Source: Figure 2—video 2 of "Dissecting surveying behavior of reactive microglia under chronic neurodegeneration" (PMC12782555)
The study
The authors infect mice with prions (mouse-adapted strain SSLOW, injected intraperitoneally), cut acute slices of cerebral cortex at different disease stages, and film the brain's myeloid cells (mainly microglia) ex vivo, comparing them with cells in slices from non-infected mice.

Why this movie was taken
It is the infected-tissue example, from a mouse at the late sub-clinical stage (111–113 days after inoculation), paired with a movie of a non-infected slice. In Cx3cr1/EGFP mice, EGFP (green) replaces part of the Cx3cr1 gene and marks myeloid cells. Hoechst (blue) stains nuclei; the caption calls them neuronal nuclei, but Hoechst is not neuron-specific. Single panel. According to the methods, slices were filmed with a 10X objective as z-stacks of 10 planes about 2 µm apart, at 37°C and 5% CO2. The caption gives one frame every 5 min for 3 h; the file holds more frames than that implies, so the time per file frame is uncertain. No clock is printed. Scale bar 20 µm.

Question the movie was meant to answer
How do the green cells in infected cortex behave over time, in their processes and their cell bodies?

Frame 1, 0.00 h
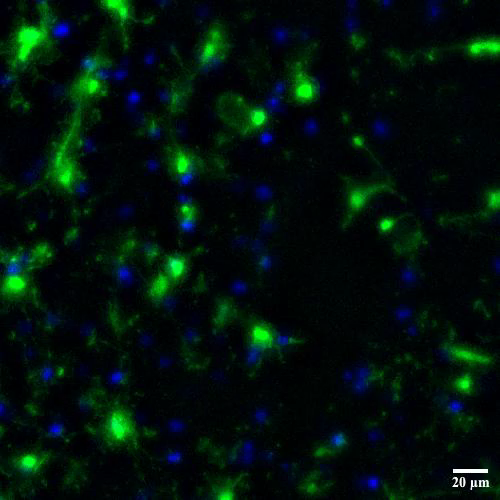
Microglia are the brain's resident phagocytes. In healthy cortex each holds its own territory, keeping its cell body nearly still while thin, branched processes extend and retract, sampling synapses and neuronal surfaces and steering toward signals such as ATP from injured cells. This slice comes from a prion-infected mouse before overt disease, and the movie asks whether such cells still survey with processes from a fixed post or start moving their bodies.

EGFP driven from Cx3cr1 reports myeloid cells, mostly microglia. Here many look reactive: their bodies are bulky, with few, short or thick processes, and they are unevenly spaced, some paired or clustered. Others are elongated, and one keeps several tapering arms, so the population is mixed. The paired non-infected slice, filmed the same way, shows evenly spaced cells with many fine branches, so the simplification here is not just poor resolution. Slicing can itself make microglia less branched within hours (PMC11604457), but it was common to both.

Two cells have a compact, bright body joined to a dim, rounded EGFP domain roughly 20 µm wide, about the size of a neuronal cell body. This is probably a thin sheet or cup wrapped around a neighbour, since reactive microglia partly envelop living neurons in prion disease (PMC11601909). No clear Hoechst-stained nucleus lies inside either, so a large vacuole or a flattened lamella remains possible, although Hoechst may not have reached every nucleus. Motility cannot yet be judged.

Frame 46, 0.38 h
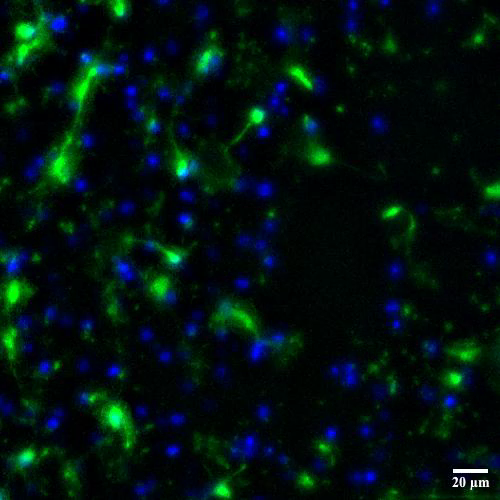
Some reactive microglia are now moving whole cell bodies rather than surveying from a fixed post. The formerly several-armed cell first pulled its arms into a curved, broad front, spread a dim sheet, then brought its body forward about 30 µm, leaving a thin tail. Nearby nuclei shifted far less (about 3 µm), so tissue drift cannot explain this. The sequence fits actin-driven protrusion followed by actomyosin pulling up the rear, though the labels' timing is too uncertain for a firm speed.

Other cells remodel without travelling far. One cell that bore a rounded domain lost it and grew a straight stalk from an almost stationary body; the other thinned its domain to a curved arm. Their short life does not decide between transient lamellae and brief cups around neurons, because neuronal envelopment in prion disease can last only minutes and reverse (PMC13365027). Another dim, rounded sheet began against a neighbouring microglial cell and widened to about 25 µm before the stalk met its far edge. It therefore more likely belongs to that neighbour than to the stalked cell, though overlap in depth is possible.

The long, linked pair barely moved, so motility is heterogeneous.

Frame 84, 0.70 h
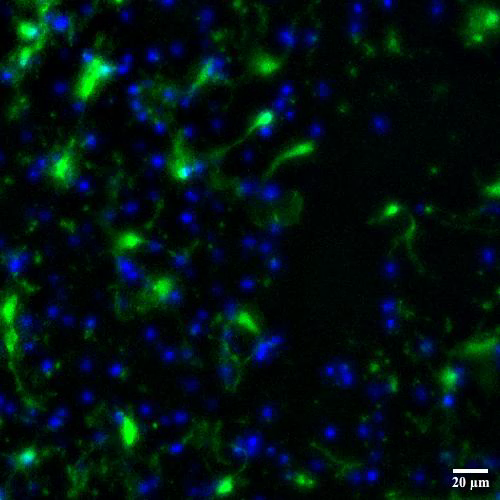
Several microglia now relocate by a two-step cycle: a process goes out first, then the cell body flows into it. The clearest had already laid a process away from its paired neighbour; its EGFP-filled body stretched along that process, apparently with a Hoechst-stained nucleus inside, and rounded up at the far end, about 25 µm away. Most surrounding nuclei kept their positions. Actin growth at the front and myosin-driven squeezing of the nucleus probably power this. Another cell likewise slid about 10 µm into its arm and became compact.

A third kind of behaviour appears beside the cell-poor zone: one microglial cell arched its body and sent processes around a dark, rounded space until EGFP closed a complete ring about 20 µm across. That is neuron-sized, so the cell may be encircling a neuron, but no Hoechst-stained nucleus is resolved inside and the image cannot show whether the wrap closes in depth.

The cell with the thin tail repolarized: it spread a sheet opposite the tail, narrowed this into a new tapering front, then withdrew the tail. The stalked cell stayed nearly still while its stalk lengthened and flared where it meets the neighbouring sheet, which leaves their boundary unresolved.

Farther off, a dim domain formed among clustered nuclei, its owner unclear. The linked pair lost its visible bridge as one cell compacted, so even seemingly stationary cells remodel.

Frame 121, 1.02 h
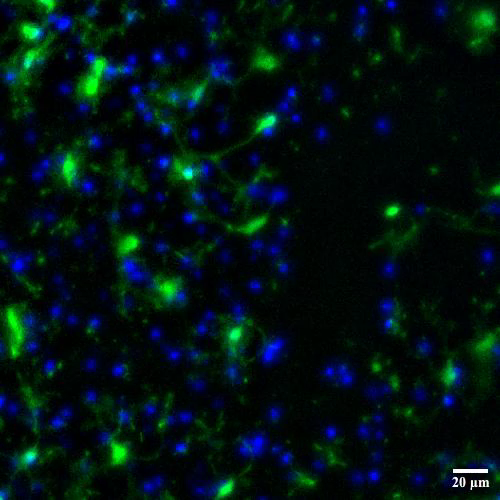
Reactive microglia keep relocating, and one now shows that a thin sheet can be the leading edge for its own body. The elongated cell shortened, passed beside a neuron-sized nucleus and poured its EGFP-filled body into the dim sheet ahead; it then turned, re-elongated and sent a tapering, branched front into a nucleus-rich area. It travelled roughly 50 µm while surrounding nuclei shifted only a few micrometres. This makes the sheet most likely an exploratory lamella of this cell rather than a wrap around a neighbour. Actin probably spreads the sheet and myosin pulls the rear in.

The ring-forming cell kept a complete EGFP rim around the dark, neuron-sized space for most of the interval. Then its body moved about 10 µm around the rim to the adjoining flank and the ring opened on the far side, leaving a thin arc. This looks like a reversible wrap around a neuron or another rounded structure; at about 20 µm it is too wide for a capillary. With no nucleus resolved inside, the target is not identified, and engulfment is not shown.

The stalked cell stays anchored while its process thins, and the cell at the sparse side swaps arms for a broad veil without moving its body, so surveying and migration coexist.

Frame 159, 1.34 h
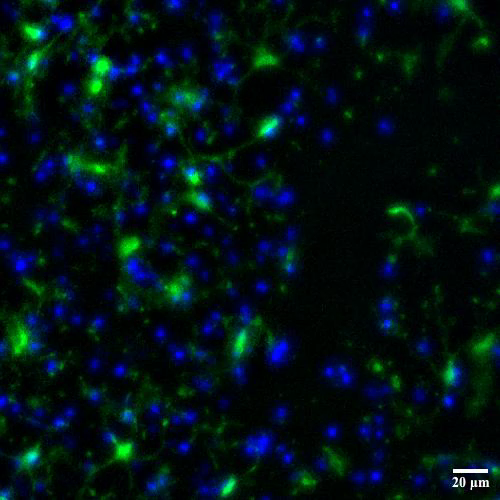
Several microglia keep pulling their cell bodies into processes they have already sent out. The cell that had re-elongated moved on along the tapering front it had pushed among the nuclei, broadened into a curved sheet and finally gathered into a compact body. It ended about 35 µm away, beside the cell at the stalk's end, with a Hoechst-stained nucleus overlapping it. Most nearby nuclei shifted only about 3–5 µm, with those on the two flanks of the cell-poor zone creeping toward each other. Most of the cell's travel came early, followed by slower compaction, so migration is episodic. Contact with its new neighbour is possible but not resolved.

A second cell, previously upright and stationary, extended a sideways arm and moved its EGFP-filled cytoplasm about 15 µm into it; the arm's tip is forked or spread along a dim strand.

At the sparse side, the compact body stretched into an arched arm continuous with the veil, supporting the veil as its own. Actin-driven protrusion and rear contraction probably power these moves. The stalked cell remains anchored. The former ring-forming cell keeps its body on one flank with only a partial arc around the dark space.

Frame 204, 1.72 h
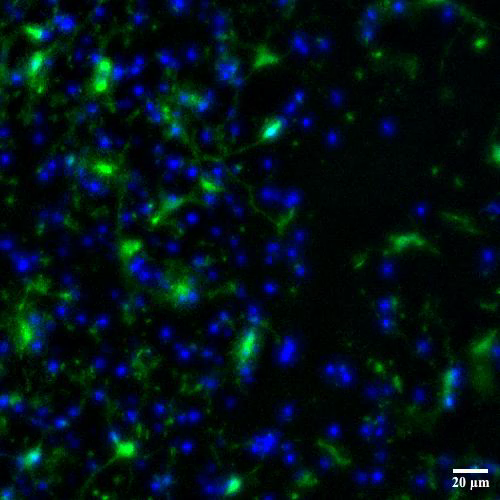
Two adjacent reactive microglia now separate. The recently compacted cell first spread a dim sheet away from its neighbour at the stalk's end, then stretched into it, and its EGFP-filled body, with a Hoechst-stained nucleus overlapping it, moved about 20 µm relative to the tissue before thinning behind a small bright tip. The neighbour shifted several micrometres the other way, roughly doubling the distance between the bodies, although a thin tail still reaches toward it. Contact-dependent repulsion could explain this, but independent turning fits equally well, since contact was never resolved.

At the sparse side, the arched cell emptied its arch and poured its body nearly 20 µm into the veil, mostly early, then spread with tapering ends. The veil was therefore its leading lamella, so this cell was migrating rather than merely surveying.

The stalked cell's body stays anchored, while a thin process from the branch point at the stalk's end reaches past paired nuclei and flares at its tip. Its owner is uncertain, but long-range probing continues alongside migration.

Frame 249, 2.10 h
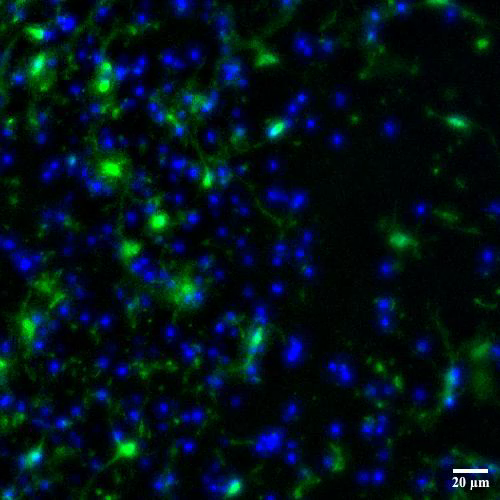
Reactive microglia continue to switch between moving and pausing, and a newly visible one enters the cell-poor zone. That EGFP-positive cell first crept along the edge of the view, then turned, pushed out a tapering front and quickly brought its body forward. It ended about 30 µm away as a spindle trailing a thin process, while the nearest nuclei shifted only a few micrometres. Front extension followed by a rear pull again suggests actin protrusion with actomyosin contraction.

The stretched cell that had left its neighbour briefly forked, dropped one branch, then drew its body into the end that held the bright tip, rounding up about 10 µm on. The fork may be competing fronts, with one winning. The sparse-side cell withdrew its tapering arms, cast out a short sheet toward nearby nuclei and took it back, and shuttled its body by about 10 µm with little net travel, so it was still exploring rather than fully at rest.

Surveying persists: the stalked cell's body stays put while the long probe beyond the branch point shortens and then reaches out again, thinner and with less flare. Another anchored cell, on paired nuclei, strengthens a thin process of about 30 µm that was only faint at the start.

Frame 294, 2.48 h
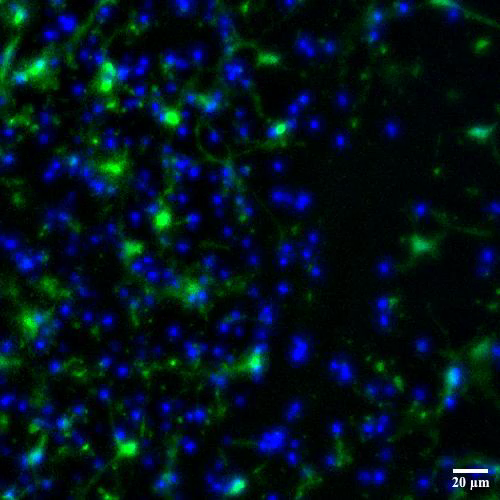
A resting reactive microglia resumes migration here: the cell at the stalk's end stretched up its existing process, poured its body along it and rounded up about 40 µm away. Most of this travel came in the first half, while nearby nuclei shifted about 3 µm or less. The stalk and branch point persist after it leaves, favouring the anchored stalked cell as their owner; the long probe beyond has thinned to a faint thread.

Not every protrusion commits the body. The cell this one had earlier separated from extended a thick arm, then withdrew it almost in place. The sparse-side cell moved about 10 µm, reversed along an opposite arm for about 20 µm, then paused with a thin arm touching a nearby nucleus, suggesting that front and rear can swap. Two others jumped late by about 12 µm: the spindle, and the former ring-forming cell, which flowed toward an arm it had already laid among clustered nuclei. Such bursts probably reflect actomyosin pulling after slower adhesion or protrusion.

The anchored cell on paired nuclei held its 30 µm process through most of the interval; only at the end did the stretch next to its body fade, leaving a distant thread, so full withdrawal is not yet shown.

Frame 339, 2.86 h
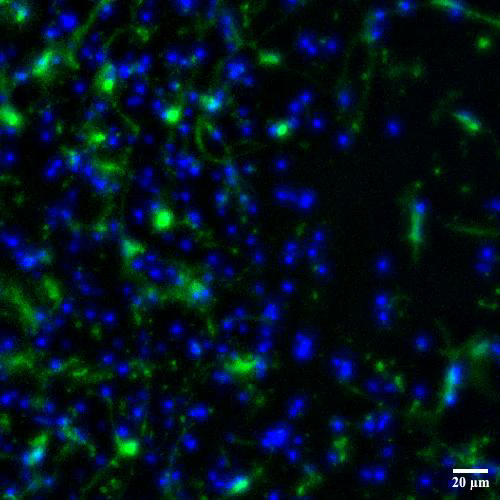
Microglia continue to split between moving and surveying. The sparse-side cell ends its pause: its thin arm first cupped part of a neuron-sized nucleus, then the EGFP-filled body rather abruptly flowed along that arm, forming a bar roughly 30 µm long against the nucleus that later thinned and lengthened at both ends. The body's centre advanced about 10 µm, so contact came first and the body followed, although the rear has not yet released. In the cell-poor zone, the spindle turns and shifts less than 10 µm. The former ring-forming cell slides a similar short distance into a sideways arm among clustered nuclei.

Anchored cells probe instead. One round-bodied cell sends a beaded process of about 20–25 µm, then withdraws it while its body stays put; another grows a thin process of about 30 µm and still holds it. Actin assembly and disassembly probably drive these cycles. Near the branch point, an EGFP-positive process curves around a neuron-sized oval containing a nucleus and thickens, a possible partial wrap, with its owner uncertain.

At the margin of the view, an EGFP-positive strip appears along the edge and then a body fills in and compacts while a nearby strand fades. The cell probably entered from outside, though movement from another depth fits too.

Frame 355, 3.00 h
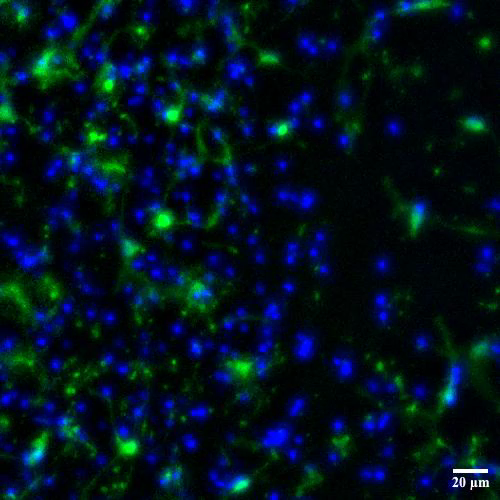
Reactive microglia are still mixing body repositioning with probing as the recording ends. The bar-shaped sparse-side cell drew its rear end in and gathered its EGFP-filled body against the Hoechst-stained nucleus it had reached, moving only about 5 µm overall. It then put out a new arm of about 20–25 µm at an angle to the old axis. Rear contraction followed by a new actin-driven front probably explains this, so the stretch was more than sampling, though whether the body will follow the arm is unknown. The nearby spindle briefly lengthened sideways, then rounded up almost in place.

At the margin of the view, an elongated EGFP-positive cell gathered in its long trailing arm and then shifted its body roughly 10–15 µm past stationary nuclei, mostly late. Part of it lies outside the view, so the distance is approximate.

Anchored cells keep remodelling. One suddenly spread a sheet about 25 µm wide. Another's recently grown 30 µm process became beaded and faded while its body stayed put, consistent with retraction, although a change in depth could contribute. The process curved around a nucleus near the branch point brightened on both flanks, so a partial wrap of a neuron remains possible.

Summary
Microglia normally survey cortex with branched processes around a nearly still cell body. In this prion-infected slice, many looked reactive at 0.00 h, with bulky bodies and few processes. By 0.38–0.70 h several were relocating: a process or thin sheet went out first, then the EGFP-filled body flowed into it, moving about 25–30 µm. One cell travelled about 50 µm by 1.02 h, and its sheet became its leading edge. Another closed a ring about 20 µm across around a dark space from about 0.57 h until just before 1.02 h, then reopened it. Actin protrusion and actomyosin contraction probably drive movement, though neither was imaged.

Movement came in bursts. Two neighbours separated around 1.72 h, a cell entered the cell-poor zone by 2.10 h, and a resting cell moved about 40 µm by 2.48 h while another reversed direction. Other cells stayed anchored, and some extended and withdrew processes of 20–30 µm. Both behaviours continued to 3.00 h; engulfment was never shown. The file holds only 48 distinct images, which at the stated 5 min would span about 3.9 h, so label times are uncertain.

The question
The EGFP-positive cells do two things: some relocate their bodies by protruding and then pulling forward, while others remain anchored and remodel processes or sheets. Individual cells alternate between moving and pausing. The movie shows this clearly: body displacement in each interval far exceeds the 1–3 µm median shift of nuclei. Tissue did deform over the whole recording, the cell-poor zone narrowing from about 75 to 35 µm, so movement must be judged against local nuclei.

The paired non-infected slice supports a difference. Its ramified cells remodelled processes while tracked bodies strayed a median of about 3 µm from local nuclei (1 of 14 beyond 10 µm), against about 20 µm here (8 of 11). Only some cells could be followed automatically, and one slice each cannot prove that infection is the cause; similar mobility appears in some aged, uninfected microglia (PMC13365027). Changes in depth are poorly resolved, and Cx3cr1 does not exclude other myeloid cells.

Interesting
1. Rounded EGFP domains may be either migratory lamellae or brief wraps. Bodies entered sheets by 1.02 and 1.72 h, but the 20 µm ring closed and reopened as a reversible neuronal envelopment would. No nucleus was resolved inside, so static images could misjudge either way. I am fairly confident about the two lamellae, less about the ring. Test: high-resolution live imaging with a neuronal membrane label, and actin or myosin inhibition.

2. The sparse-side cell reversed along an opposite arm around 2.48 h, and a forked cell dropped one branch around 2.10 h. Competing fronts could let microglia search without turning. Confidence is moderate, from few cells. Test: track F-actin and myosin reporters, and perturb Rac or RhoA signalling.

3. Detectable Hoechst-stained nuclei roughly triple during the movie, and nuclear signal increasingly overlaps EGFP-positive bodies. The non-infected slice also gains nuclei, about doubling, which points to gradual dye penetration rather than disease, with focus drift possible and proliferation unlikely this fast. Dying cells might still contribute and attract microglia, but this is speculative. Test: prestain longer, and add a membrane-impermeant death dye and NeuN.

